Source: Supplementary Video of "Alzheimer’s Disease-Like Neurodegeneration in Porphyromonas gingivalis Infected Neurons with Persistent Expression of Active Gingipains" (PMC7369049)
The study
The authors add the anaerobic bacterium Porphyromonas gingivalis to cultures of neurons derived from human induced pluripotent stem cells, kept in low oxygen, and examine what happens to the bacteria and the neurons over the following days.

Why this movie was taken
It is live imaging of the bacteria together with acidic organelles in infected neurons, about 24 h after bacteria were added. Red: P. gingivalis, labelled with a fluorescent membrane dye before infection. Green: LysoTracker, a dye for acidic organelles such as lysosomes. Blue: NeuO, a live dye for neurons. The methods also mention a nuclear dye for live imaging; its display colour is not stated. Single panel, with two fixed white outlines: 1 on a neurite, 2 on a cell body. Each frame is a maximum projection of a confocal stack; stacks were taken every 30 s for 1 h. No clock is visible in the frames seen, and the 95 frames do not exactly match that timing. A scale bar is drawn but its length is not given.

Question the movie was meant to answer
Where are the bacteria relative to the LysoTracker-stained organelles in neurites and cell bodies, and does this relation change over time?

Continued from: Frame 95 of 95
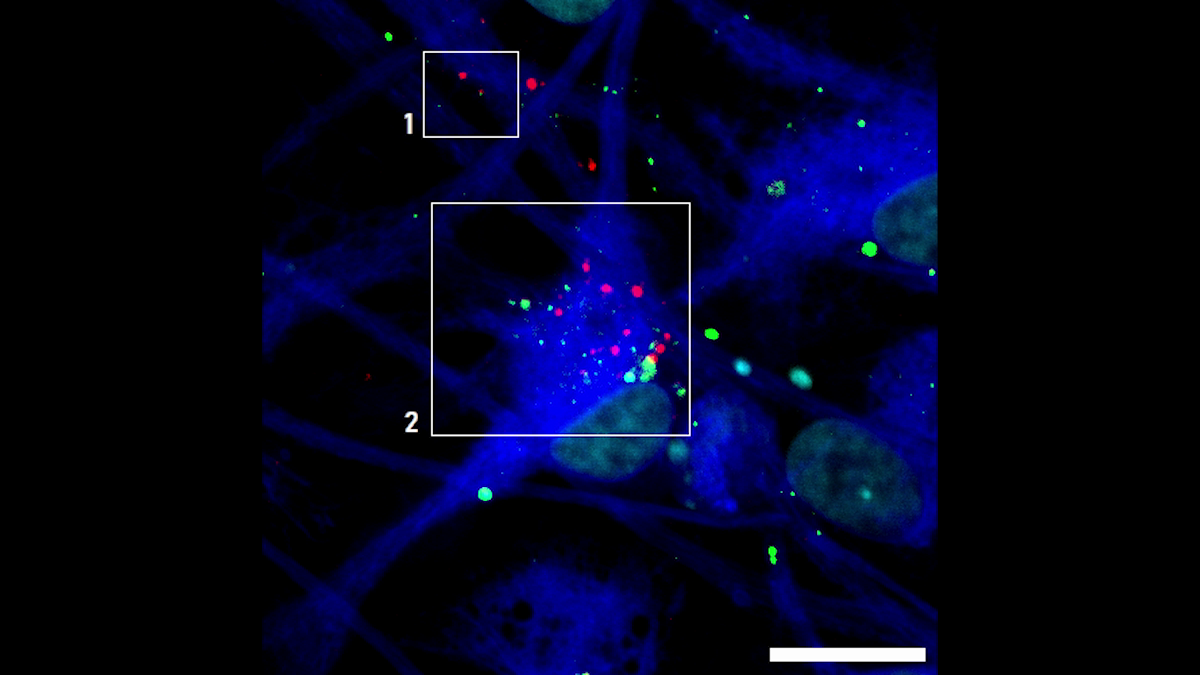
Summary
Neurons move degradative cargo through V-ATPase-acidified organelles, which motors carry along microtubules between neurites and soma. About 24 h after infection, one soma contains roughly a dozen larger bacterial bodies among many LysoTracker-positive organelles. The 95 frames blend about 60 successive stacks, which is 30 min at 30 s spacing, or one stack a minute if they fill the hour. Moving bodies therefore often appear twice.

By frame 13, LysoTracker roughly halves in this soma and falls as much in its nearly bacteria-free neighbour. The loss pauses until about frame 37 and then resumes; by the end both have lost more than four-fifths of their small-organelle signal, so bleaching or a culture-wide change is likelier than a local bacterial effect. Acidic organelles keep rearranging, and around frames 57–83 one rod travels back and forth down a process, enters the soma and passes a bacterium. The soma's bacteria mostly hold their pattern as the cell shifts. Bacterial signal at the perinuclear cluster keeps its LysoTracker overlap throughout, while overlap opposite it weakens and is gone after about frame 50. In neurite outline 1, a small bacterial body carries acidic signal from the first frame to the last and moves with it.

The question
The movie answers this mostly. In the soma, about 35–70% of the bacterial signal at the perinuclear cluster overlaps LysoTracker throughout, but elsewhere overlap is no more than random stacking would give for most of the recording. In the neurite, the larger bacterium meets acidic signal only in passing, while the smaller one stays paired with it through shared movements (frames 37–49 and 73). Frames 1, 25, 49, 73 and 95 show the separation and the lasting perinuclear overlap; frames 1, 49 and 61 show the overlap opposite the cluster and its loss. Individual relations change, but I saw no progressive bacterial entry into acidic organelles.

Projection cannot distinguish enclosure from stacking, or confirm that every bacterium is inside the cell. Both LysoTracker and the bacterial dye fade, so late loss of overlap and shrinking bacterial signal are unreliable. In endothelial cells P. gingivalis can also disturb lysosomal acidity [PMC12370697], so weakly acidic bacterial compartments are possible. Escape, delayed acidification, digestion and bacterial viability remain unresolved.

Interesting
1. Most soma bacteria stay nearly fixed while acidic organelles pass, including the arriving rod (frames 73–83). Exceptions are a bacterium at the soma's margin that moves toward the perinuclear cluster (frames 37–73) and a small bacterial-dye speck that moves along the upper process (frames 77–86). Large bodies may lack motor-linked membranes or be trapped in crowded cytoplasm, while small bodies or shed vesicles are carried. The mobility difference is clear; its cause is not. Faster volumetric tracking with LAMP1 and Rab7 reporters, followed by correlative electron microscopy, would test this.

2. Bacterial load is very uneven: one soma holds many, and its NeuO-positive neighbour almost none. This could reflect chance contact, differences in uptake or clearance, or local aggregates. I am confident of the difference in this field, but not of its generality. Counting bacteria per cell in many fields from the time of addition, with inside/outside staining, would separate these.

3. The cell below the infected soma contains round, NeuO-poor spaces that persist and have little LysoTracker signal or bacterial label (frames 1–95). They could be lipid droplets, swollen endosomes or stress-related vacuoles; I am sure they persist, but unsure what they are. Lipid and endosomal markers, compared with uninfected low-oxygen cultures, would test identity and any infection link.

